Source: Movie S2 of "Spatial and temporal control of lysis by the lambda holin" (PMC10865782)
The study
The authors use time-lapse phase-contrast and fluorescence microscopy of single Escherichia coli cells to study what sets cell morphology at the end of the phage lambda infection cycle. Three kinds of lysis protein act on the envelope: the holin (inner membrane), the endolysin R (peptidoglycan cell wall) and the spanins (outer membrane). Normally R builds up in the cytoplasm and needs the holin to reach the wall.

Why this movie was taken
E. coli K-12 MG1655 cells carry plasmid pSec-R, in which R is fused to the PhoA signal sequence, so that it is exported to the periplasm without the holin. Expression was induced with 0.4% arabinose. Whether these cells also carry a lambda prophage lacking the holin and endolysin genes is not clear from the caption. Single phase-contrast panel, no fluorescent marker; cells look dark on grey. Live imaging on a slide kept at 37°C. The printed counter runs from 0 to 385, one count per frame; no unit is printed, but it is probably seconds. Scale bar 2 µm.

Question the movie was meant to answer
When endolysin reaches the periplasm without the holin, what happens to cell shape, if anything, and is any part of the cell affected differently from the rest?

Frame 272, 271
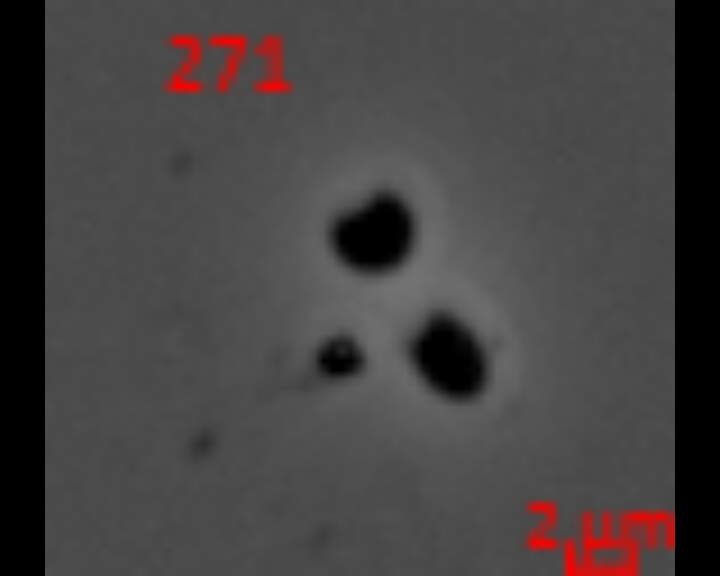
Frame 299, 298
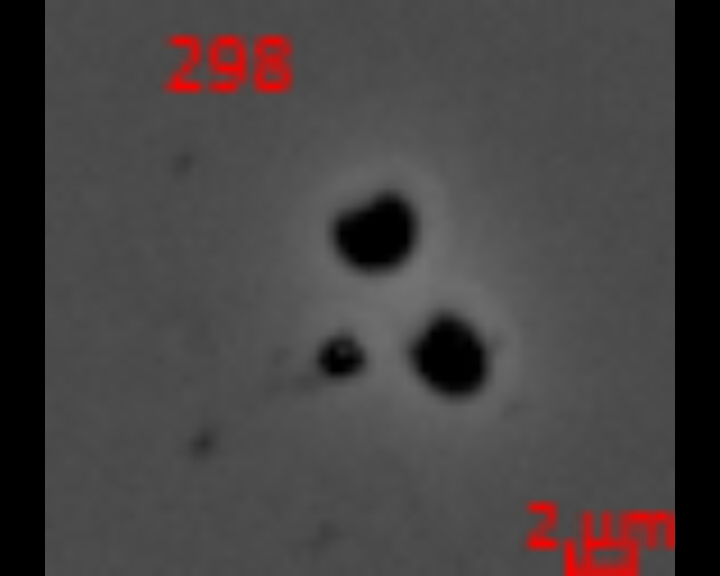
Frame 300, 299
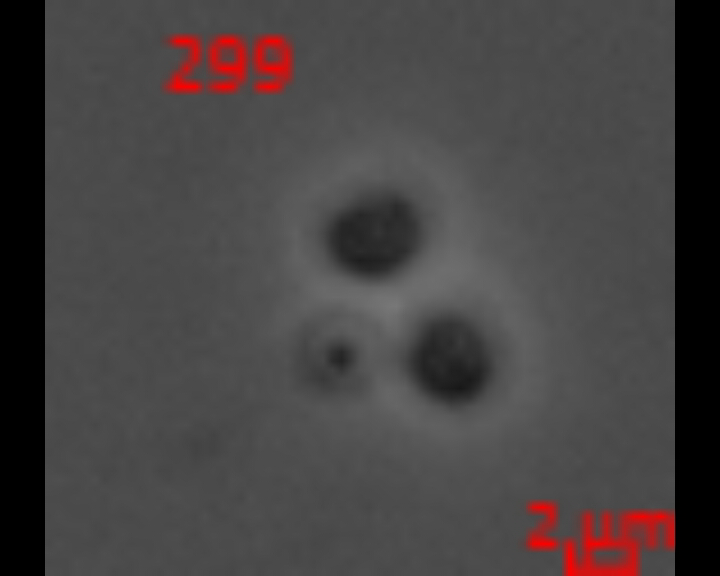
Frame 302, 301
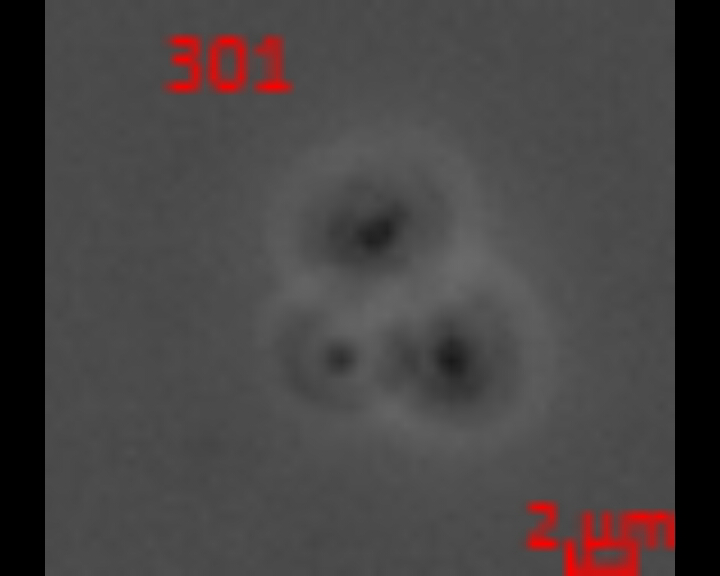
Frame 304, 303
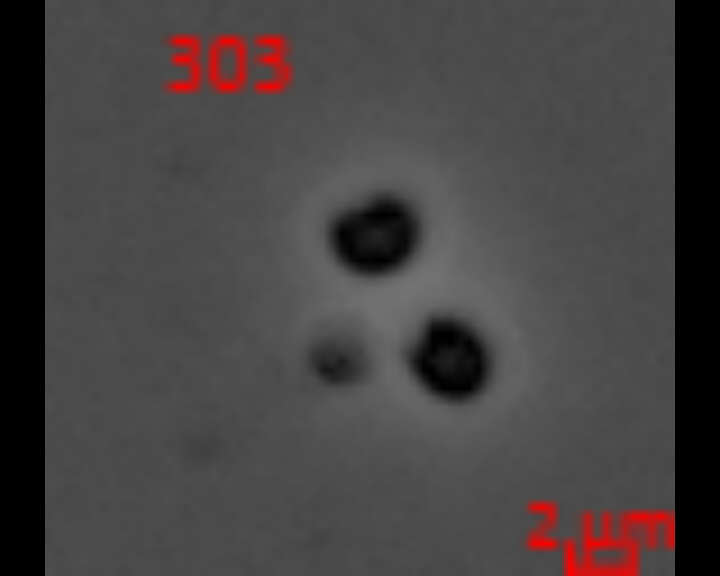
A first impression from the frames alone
An inward polar dent forms after the cell has rounded and persists to the end. Seen: the pole is flat near clock 234, concave by about 252, and stays indented through 385 while the rest of the outline is convex. Established: positive turgor pushes a free envelope outward, so a stiff patch alone would flatten but not easily turn inward. Inference: the dent needs something more. Options are a held patch with swelling around it, buckling of a residual cap after turgor falls, or cytoplasm withdrawn beneath a phase-pale widened periplasm. The outline looks convex in the defocused frame at 299, which is compatible with an outer membrane bridging the dent, but blur explains it equally well. This is the clearest part of the cell that behaves differently after wall cutting.

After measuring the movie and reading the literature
Rounded bacteria keep a shallow dent near one pole
When a wall-cutting enzyme is exported in E. coli, both rods in this film round up yet keep one shallow inward dent in the dark cell body near a former end; a pale pocket of widened periplasm, as seen at cell ends in the paper's other movies, is a likely but untested cause.

The tests that would settle the cause, separate inner- and outer-membrane markers, a wall label and an osmotic shift, cannot be run on this movie. My check for pale material in the dent had no power: it could not single out a pocket plainly visible in Movie S1. So the dent is seen; its mechanism is untested.

Exporting lambda endolysin without holin turns these two E. coli rods into near-spheres, described in the paper as isotropic. By the end, 2 of 2 cells carry a shallow dent near one former pole. In the far cell its birth is visible: depth below the convex hull is 0.78 ± 0.11 px to frame 240, clears four standard deviations at frame 252, and averages 2.4 px and, after a refocus, 3.2 px. It holds at four thresholds and at steady focus. The concavity is under 0.1 µm. In the near cell a 3.0 px dent at the junction-facing end is seen only after the refocus, so its timing is unknown, and an outer-pole rule fails.

Several measurements cut against a tidy story. The far dent becomes shallower within each focus state, although it never vanishes. The deepest points are 20-30° off the rod axis. The far chord equals the rod width before the refocus but is 0.75-1.10 µm afterwards, and the near chord is 0.77-0.87 µm against 1.04 µm. A preserved whole polar cap is therefore weaker than I first judged.

The best lead comes from other movies. In 3 of 5 opened, dark cytoplasm is flat or concave beneath a pale polar pocket, and in S1 the notch fills as the cell completes rounding. None keeps a dent after full rounding, and none is Sec-R alone. I favour a pocket of widened periplasm at about 50%, with a stiff polar remnant at about 30%. The missing drop in area at onset disfavours turgor collapse. Frame 300's convex outline is blur.

I found no mention or plot of the dent: Figs 2 and 7, which show Sec-R, were opened, and the bays in Figs 5 and 6 are tied to holin rafts. The nearest paper opened is the one-sided crescent periplasm of V. cholerae spheroplasts. What remains new is small: a polar dent in 2 of 2 E. coli cells rounded by exported endolysin. Its value is as a caution that these two cells were not fully isotropic; it says nothing about frequency in other cells.

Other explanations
1. Residual stiff polar cap, flat or inverted while the side wall swells (about 30%). For: pole flat before concave; onset near equal axes (74 x 70 px, frame 240); far chord matched rod width before the refocus. Against: after the refocus the far chord is 0.75-1.10 µm and the near chord 0.77-0.87 µm against widths of 1.07 and 1.04 µm, so the match is not robust; dents are 20-30° off axis; turgor should not invert a free cap. Needs a wall label; untested.
2. Optical effect of focus, halo or tilt (about 10%). For: near-cell dent appears only after refocus, and far-cell depth steps up there. Against: far-cell onset at steady focus, in both focus states, at four thresholds.
3. Buckling after turgor loss (about 5%). Area is steady at onset, drifting slightly down later; contents unreadable because blacks are clipped. Needs osmotic shift; untested.
4. Sticking to the slide or debris (about 5%). The pole tip retreats about 20 px before the dent. Adhesion not directly tested.

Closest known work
Nearest: PMC10602287 (opened). V. cholerae spheroplasts have an enlarged crescent of periplasm on one side, shown with cytoplasmic and periplasmic fluorescent proteins. Same: rounded wall-defective cell with one-sided periplasm. Differs: arabinose stress, another species, starts from a bleb, and the pocket is proven there. Source PMC10865782 (opened): polar plasmolysis-like bays in lambda cells, tied to holin rafts; no holin here. PMC7991099 (opened): wall-inhibited E. coli become spheres with vast periplasm over hours. PMC8386018 (opened): plasmolysis at the tips of mlaE nlpI E. coli rods. Left as new: a dent near one pole in 2 of 2 E. coli cells rounded by exported endolysin without holin. Not opened: PMC10469335, PMC7156740 (abstracts only).

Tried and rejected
Focus drift at far-cell onset: rejected. Single-threshold artefact: rejected. Repeated frames: none. Area fall at onset: not found. Grey pocket filling: test lacked power against a visible pocket, so withdrawn as evidence either way; the clipped control failed to run. Rod-width match as a signature of the old cap: weakened, fails after refocus and in the near cell. Unchanging dent: rejected for the far cell, which shallows. Outer-pole rule: rejected, 1 of 2 cells. Frame 300 as a bridging membrane: rejected as blur. Two early scripts failed before giving shape numbers.

